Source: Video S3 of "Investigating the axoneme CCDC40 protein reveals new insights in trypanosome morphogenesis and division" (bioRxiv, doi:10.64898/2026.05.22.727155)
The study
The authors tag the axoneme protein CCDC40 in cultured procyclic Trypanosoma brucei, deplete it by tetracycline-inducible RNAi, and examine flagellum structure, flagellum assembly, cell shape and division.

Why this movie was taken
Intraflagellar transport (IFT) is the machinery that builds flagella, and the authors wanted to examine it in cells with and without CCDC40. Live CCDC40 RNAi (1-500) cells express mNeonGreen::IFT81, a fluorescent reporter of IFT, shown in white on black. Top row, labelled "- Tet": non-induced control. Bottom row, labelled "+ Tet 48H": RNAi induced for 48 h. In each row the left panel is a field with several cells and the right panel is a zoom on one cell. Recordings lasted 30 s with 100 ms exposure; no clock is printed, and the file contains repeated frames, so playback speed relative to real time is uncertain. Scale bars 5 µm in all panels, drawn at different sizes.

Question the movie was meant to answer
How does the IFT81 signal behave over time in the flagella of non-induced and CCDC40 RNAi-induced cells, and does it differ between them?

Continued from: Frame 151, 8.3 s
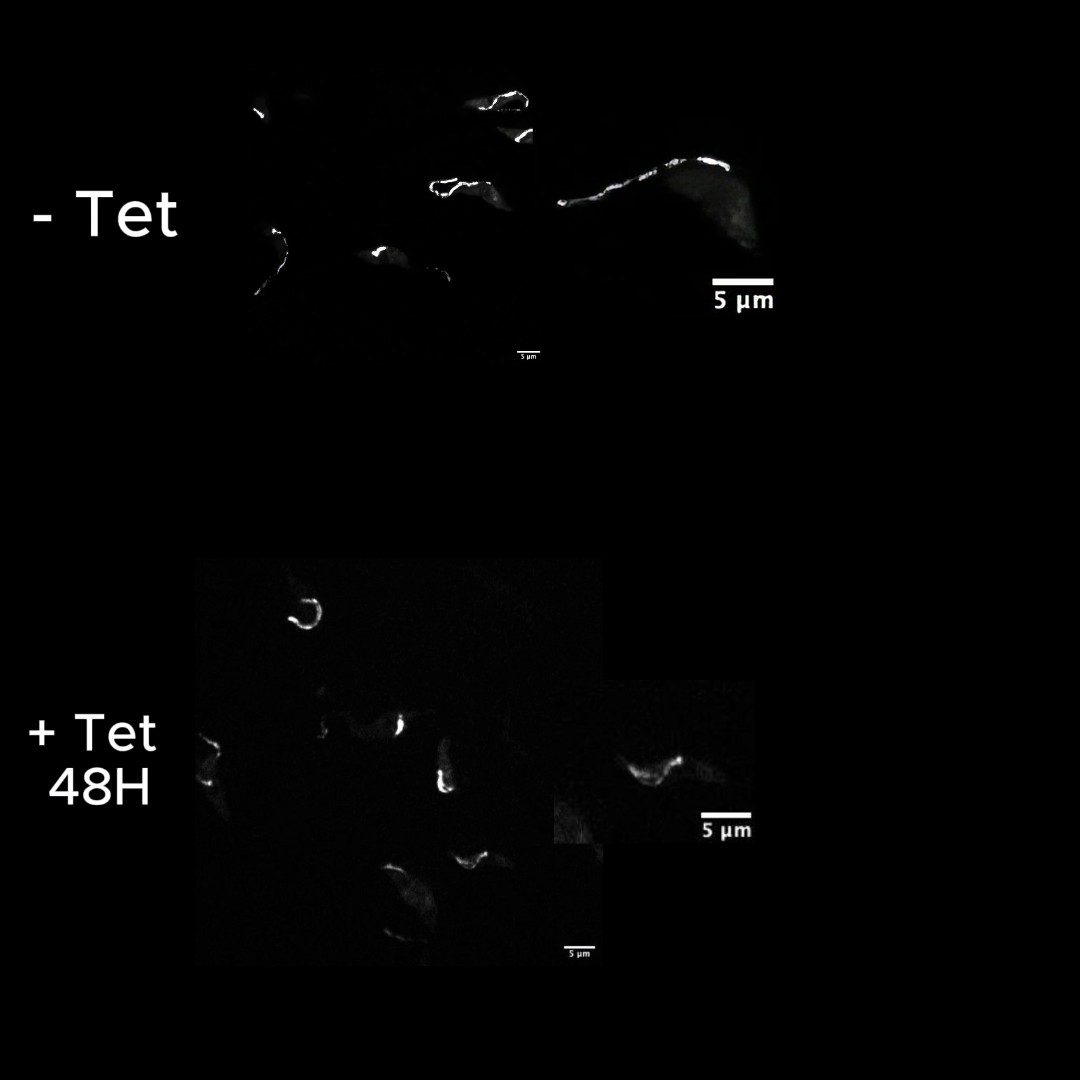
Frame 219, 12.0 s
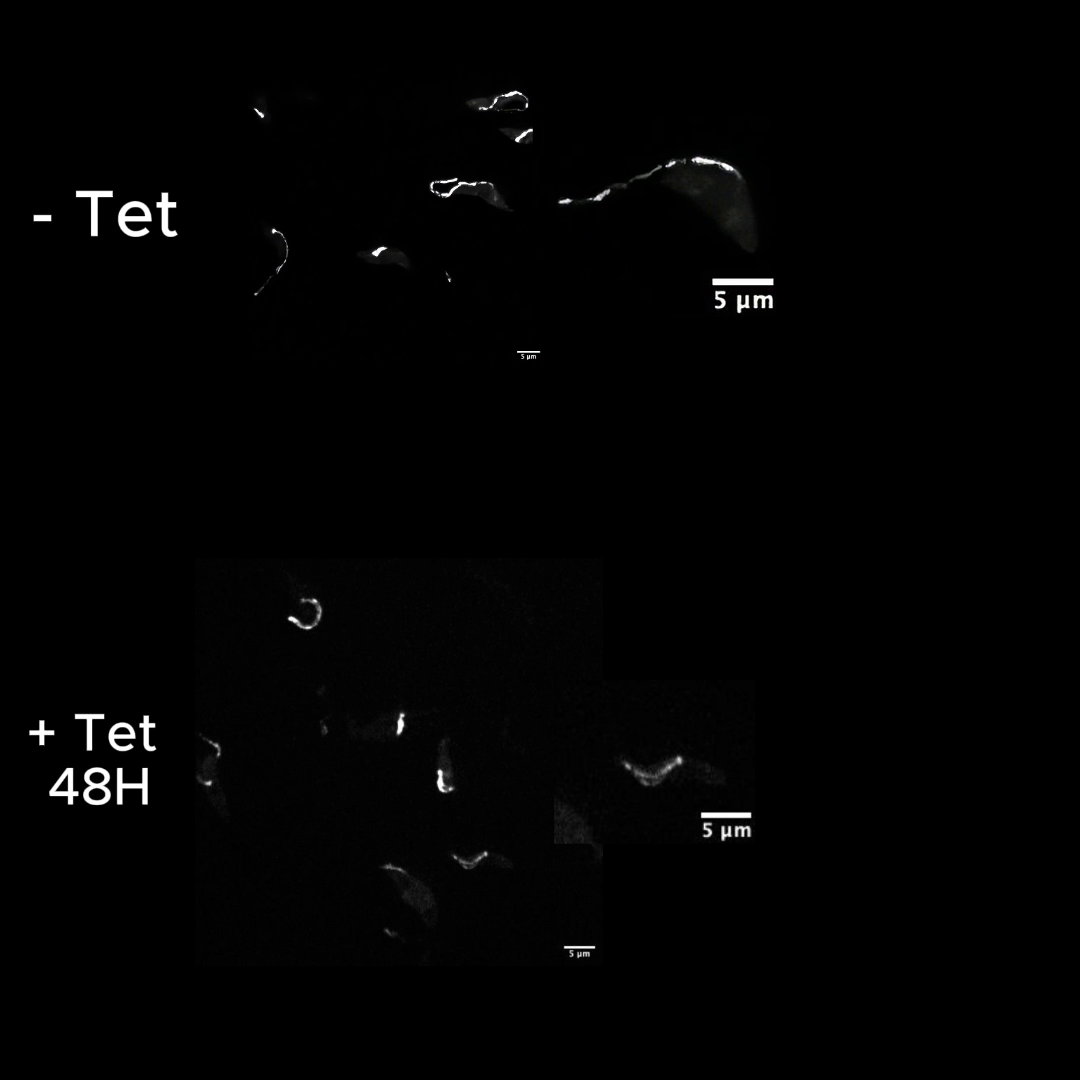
In the control cell, at least two anterograde trains travel the distal flagellum in succession. The faster IFT81 patch reaches the tip at about 10.3 s, and the tip, depleted at 8.3 s, lengthens to about 3 µm and brightens again. The slower patch covers about 3 µm behind it and has not yet arrived. The bright signal then shortens to about 1 µm without dimming at the very end, so the delivered material is gathered at the tip and mostly retained for now. Near the base, a wide gap opens and new patches move out from the proximal stretch, as expected if closely spaced trains feed from a replenished pool.

In the wider control field, a train on another flagellum runs back from the tip toward the body, covering about 4-5 µm at some 2.4 µm per second of playback and crossing outgoing trains. Retrograde transport is therefore visible directly.

In the enlarged induced cell, one patch progresses along the outer IFT81 line and nears the far end, while new ones leave the body-side spot. The curled flagellum keeps its clusters without clear progress. CCDC40-depleted flagella therefore still move IFT trains outward.

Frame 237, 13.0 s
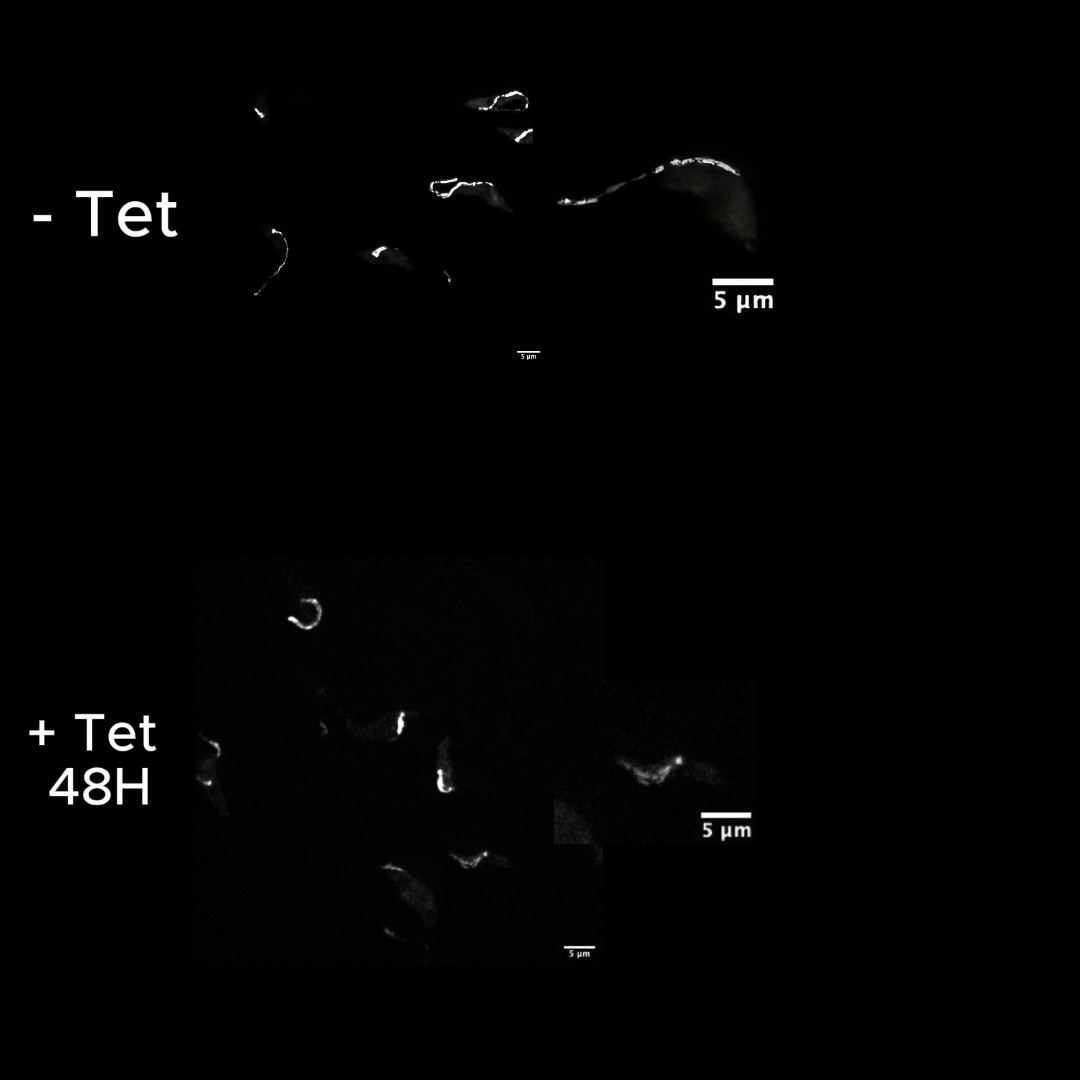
In the control cell, kinesin-2 probably delivers the second train noted at 12.0 s to the tip. Its IFT81 patch advances roughly 1 µm further over successive frames and almost joins the tip accumulation, so the bright distal stretch now spans about 2.5-3 µm. The flagellum stays in place, so this is transport rather than bending. The tip does not yet shrink, which suggests that this material has not been dismantled and sent back.

The proximal stretch meanwhile appears to feed more material outward. The gap between its two blocks fills and, after a brief merger, a short patch lies separated from the block at its distal edge. This is probably another departing train, although overlapping trains could produce the same pattern.

In the enlarged induced cell, the train that was nearing the far end arrives, and the far end brightens at about 12.5 s before fading again. The two IFT81 lines behind it stay in place with patches moving along them. The lower-edge flagellum of the induced field also receives a new train from the body side. The curled flagellum shows no clear directional progress, so only some induced flagella show evident transport.

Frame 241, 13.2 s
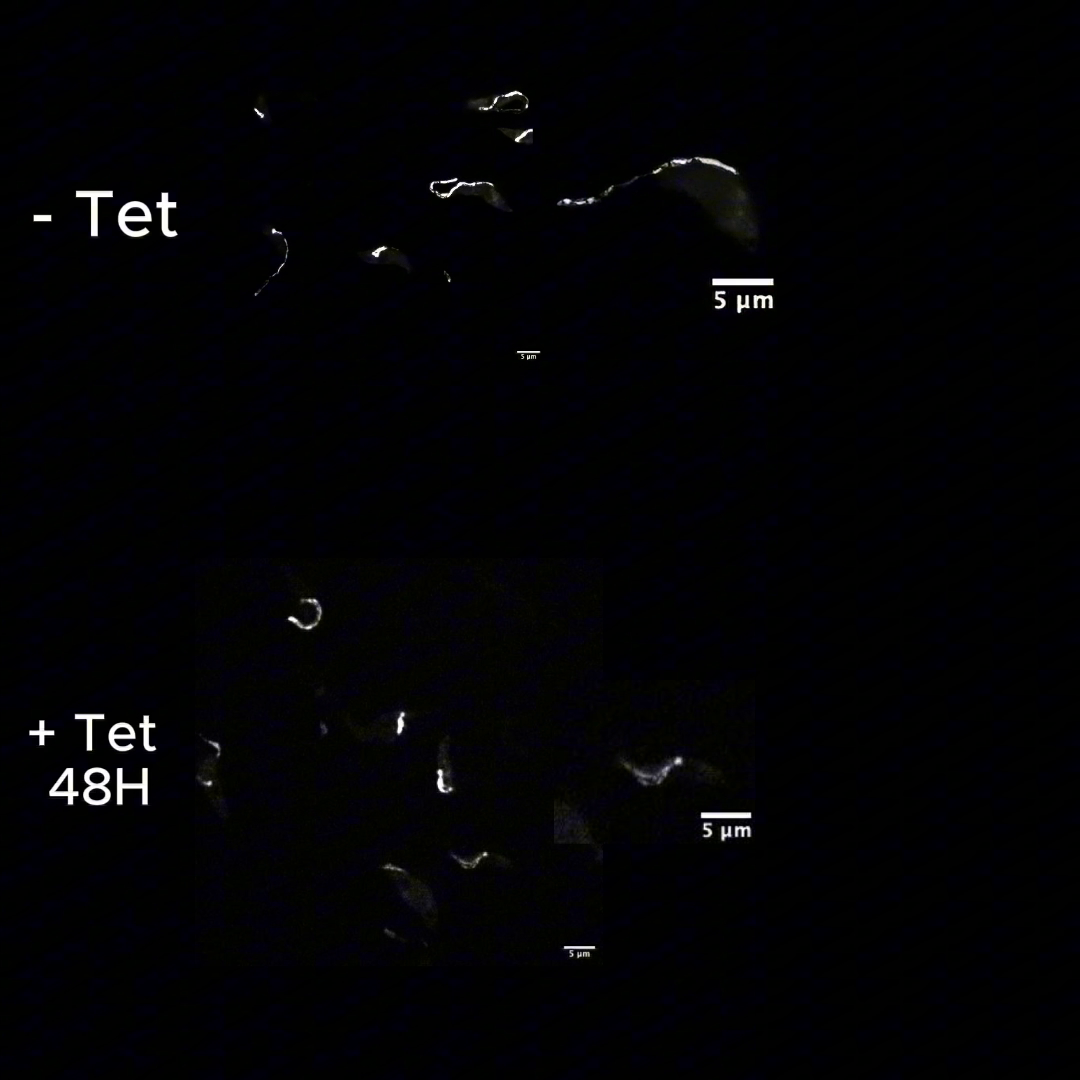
In the control cell, another train is probably following the one kinesin-2 appeared to bring to the tip. The faint mid-flagellum IFT81 patch is now a compact bright cluster roughly 0.5-1 µm closer to the tip, just behind the loaded distal stretch, with only a thin line of signal trailing it. The flagellum holds its course, so bending does not explain the shift. However, the image was re-encoded here, and sharpening of a previously smeared patch could account for part of it, so I draw no speed from this step. The distal stretch still spans about 3 µm, without visible clearance of the material delivered earlier.

Near the base, the short patch noted at 13.0 s stays in place while the gap behind it nearly fills, so its departure is not confirmed.

In the induced cells, the body-side spot, the split IFT81 lines and the curled flagellum's clusters keep their positions. This interval is too brief to add to the train movement already seen in the enlarged induced cell.

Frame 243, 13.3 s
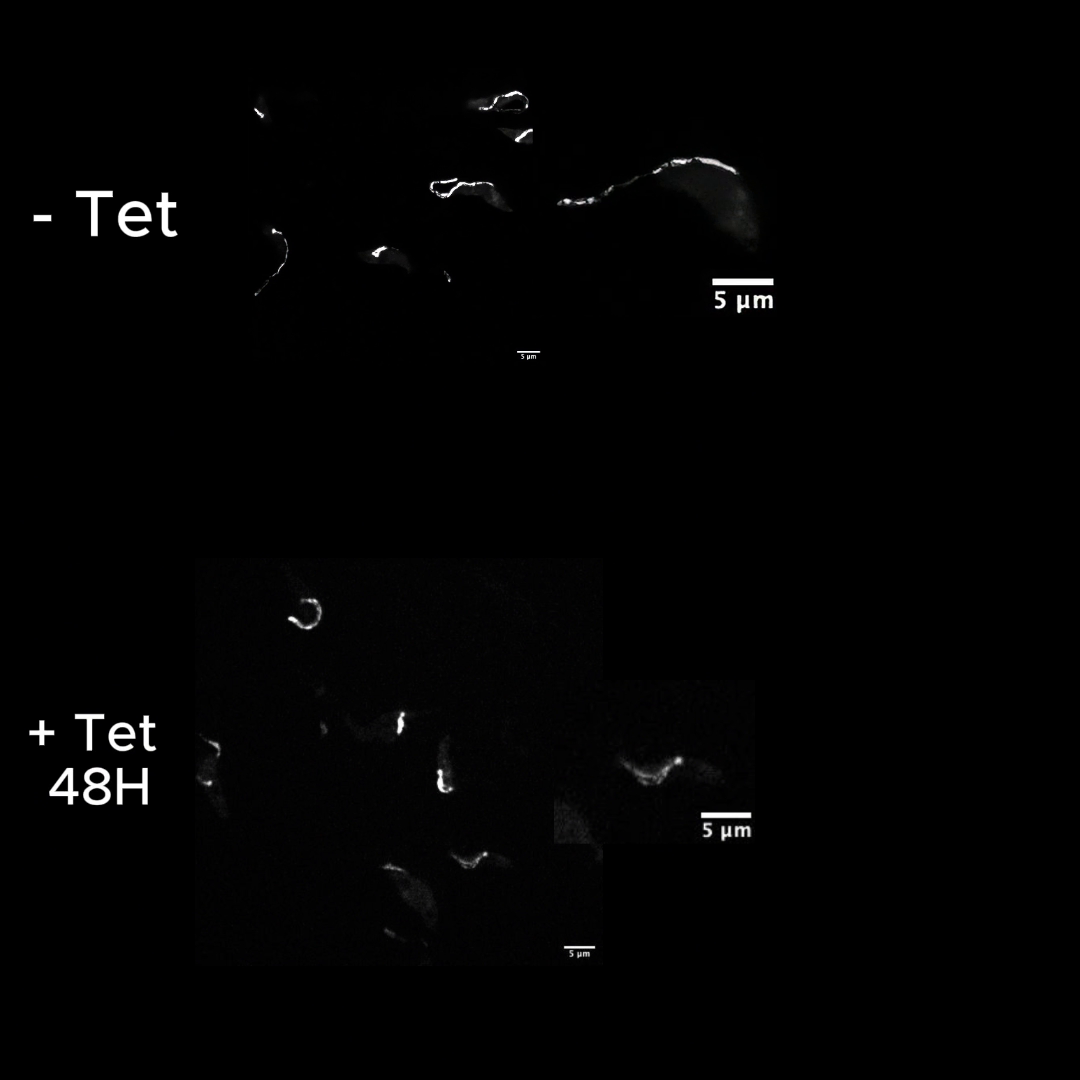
IFT81 does not visibly redistribute in either condition over this interval, which is probably too short to resolve train movement and may include repeated frames. In the control cell, the distal stretch stays loaded, the cluster following it stays in place, and the crowded stretch beside the body keeps its pattern. These trains need not have paused. The cleaner background comes from video encoding, not a loss of cytoplasmic IFT81.

The induced field shows that IFT81 distribution varies between cells. The curled flagellum carries a row of patches, while two other cells concentrate IFT81 in short, very bright stretches of roughly 3-4 µm. These could be short or growing flagella, or places where IFT material has accumulated because its return is impaired. A control cell has a similarly short, bright stretch, and flagella may leave the focal plane, so this pattern cannot be attributed to CCDC40 loss.

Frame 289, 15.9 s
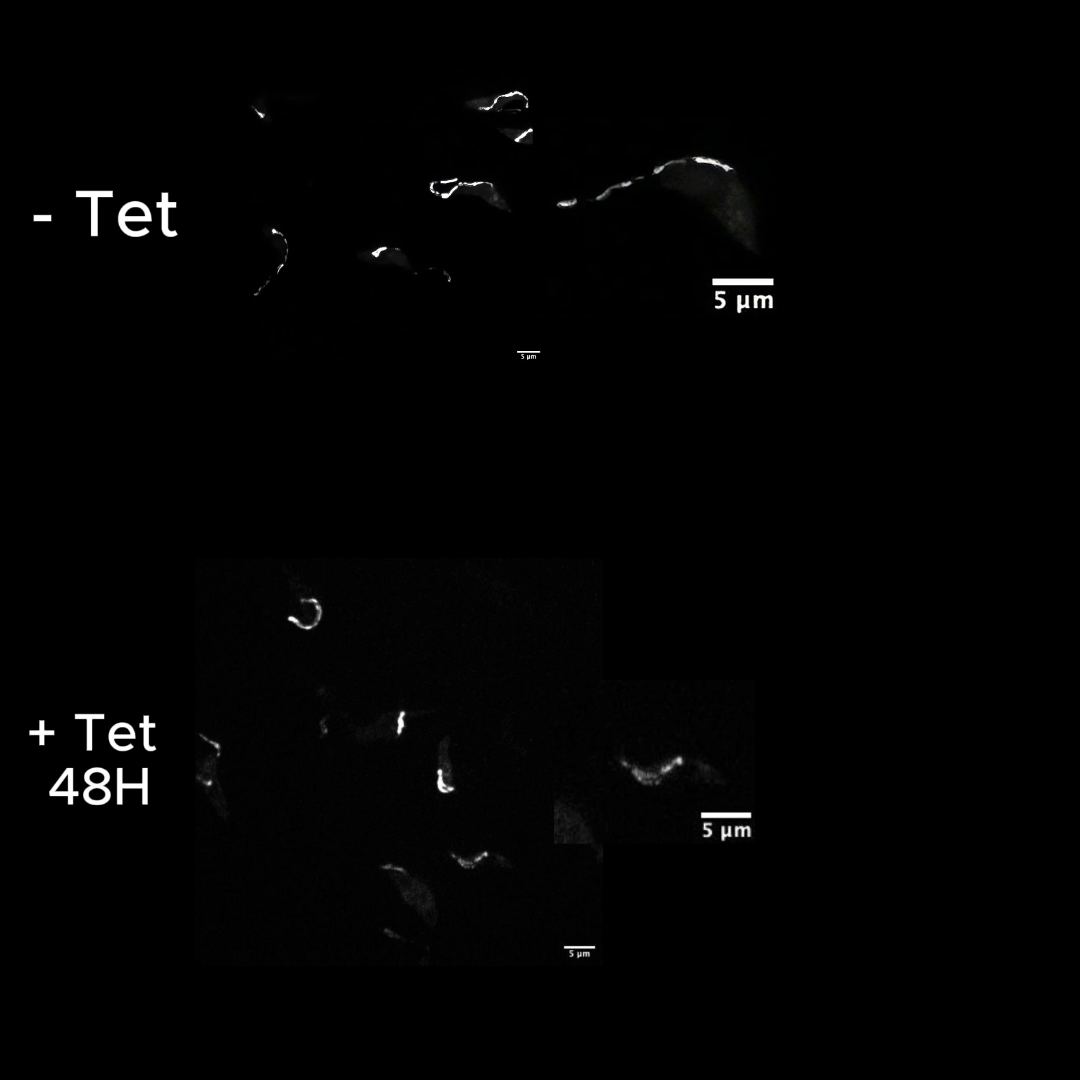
The control flagellum finishes taking up one train while the next two move out. The distal IFT81 stretch shortens stepwise from about 3 µm to just over 1 µm as the second train runs into the tip. The last micrometre brightens meanwhile, so this is delivery and packing, not clearance. Behind it, one patch advances about 2.5-3 µm through mid-flagellum and another leaves the proximal block, with gaps opening behind each, fitting two released anterograde trains.

In the wider control field, the faint segments beyond the body of the cell with the short, bright stretch are trains. One moves about 4 µm away from the body at some 1.9 µm per second of playback and a second follows. They run on that cell's own flagellum, so its bright stretch is only part of the labelled length, or a second flagellum lying beside it.

After CCDC40 depletion, another train on the enlarged cell's split lines reaches the far end at about 15.8 s. In the lower-edge flagellum a train crosses at about 2 µm per second of playback, and another induced cell with a short, bright stretch sends a train toward the tip of its far, faint flagellum. These speeds match the control segment. The curled flagellum's clusters still show no clear progress.

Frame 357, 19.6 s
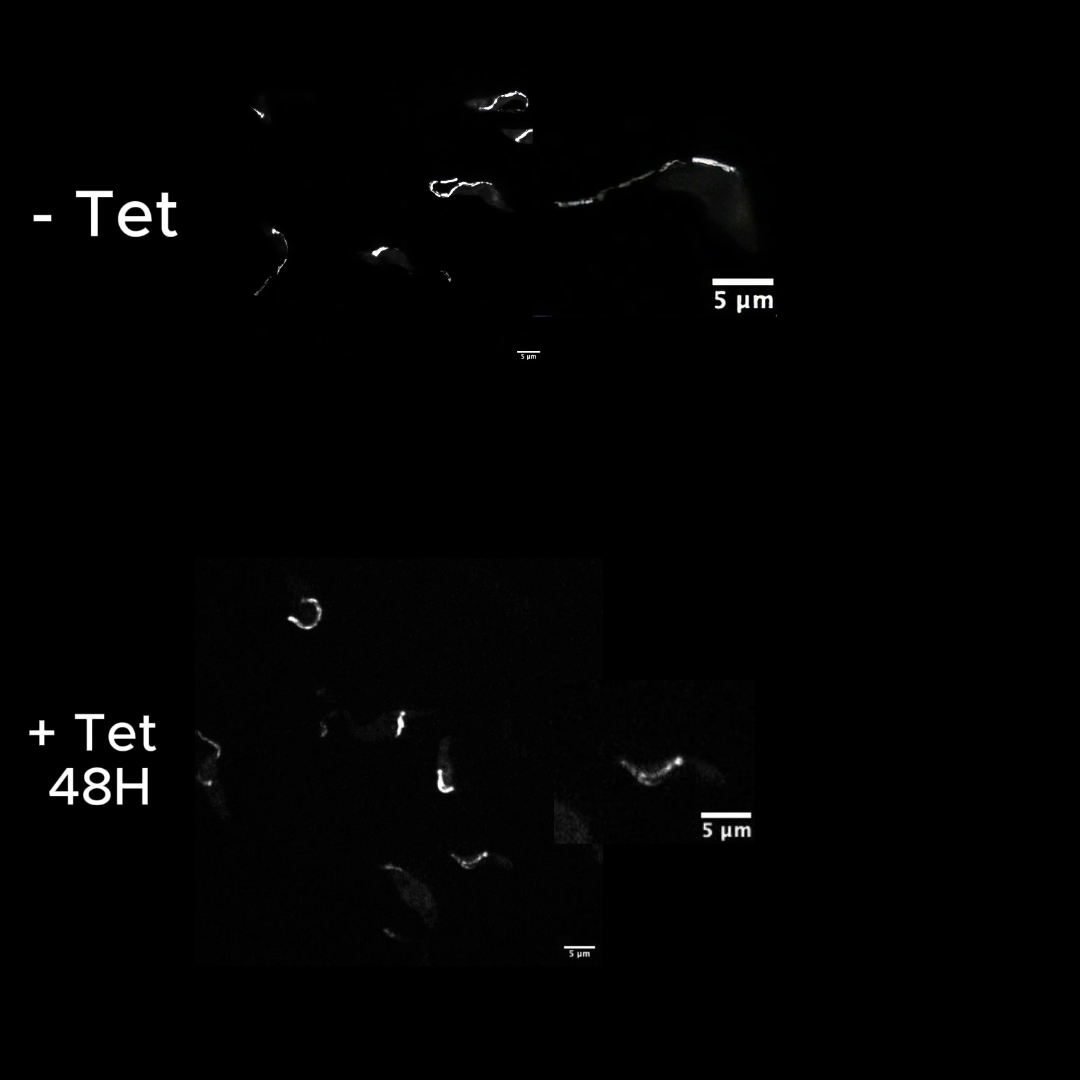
In the control cell, the tip clears and two more trains close in on it. Between about 16.5 and 19 s the last micrometre of the flagellum dims to less than half while the bright trains are still upstream, so IFT81 is leaving. Fainter signal moves toward the base at roughly 3 µm per second of playback over the same period, as dynein-2 would return it. Meanwhile two bright patches travel some 4 and 6 µm tipward at different speeds, converge, and load the distal stretch to more than 3 µm by 19.6 s. The flagellum keeps its course throughout.

Upstream, the proximal block stays bright over about 3.5 µm, but no further bright train follows these two, leaving the middle of the flagellum dim.

In the wider control field, a retrograde train crosses two outgoing ones at about 3 µm per second of playback, so both directions are directly visible there.

In the enlarged induced cell, patches keep moving along the split lines and another reaches the far end at about 19.5 s. The lower-edge flagellum delivers one more train at about 1.7 µm per second of playback. The curled flagellum's clusters remain in place.

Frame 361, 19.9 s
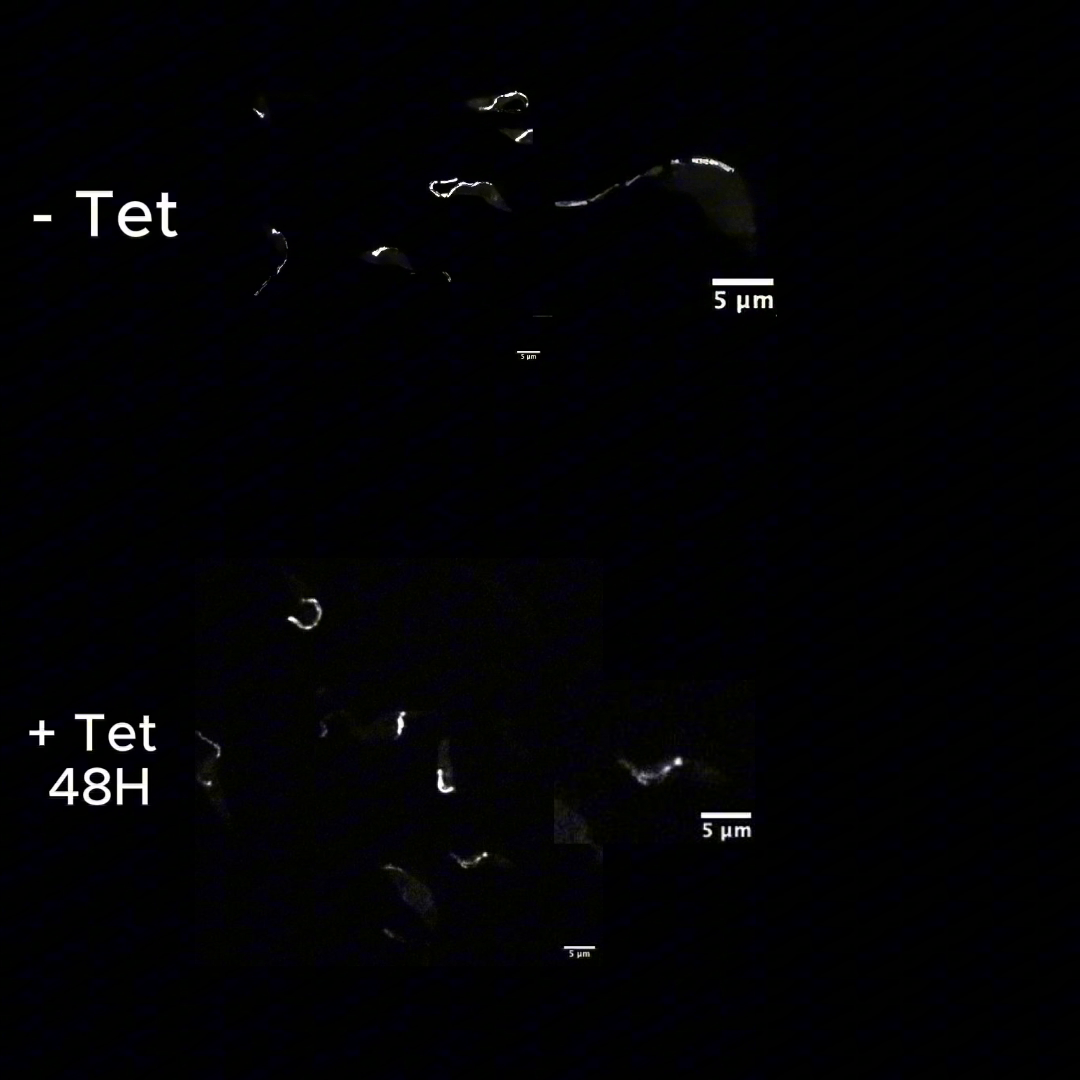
The control flagellum keeps its pattern of loaded ends with IFT material in between, and its trains probably move only slightly over this short interval. The continuous thin IFT81 signal along the middle now resolves into separate segments. A compact patch of about 0.7 µm stands ahead of the proximal block, with dark gaps on both sides, as a small train released from the basal pool would. However, signal already lay there at 19.6 s, and the image was re-encoded here, which can sharpen or erase faint links, so I cannot call this a new departure. The distal stretch shortens from about 3 µm to 2.6 µm, too little to count as another clearance, so the recently delivered material has mostly not left.

In the enlarged induced cell, IFT81 keeps its body-side spot and its two lines along the middle of the flagellum. The curled flagellum and the short, bright stretches hold their patterns. The interval is too short to follow trains in any of them.

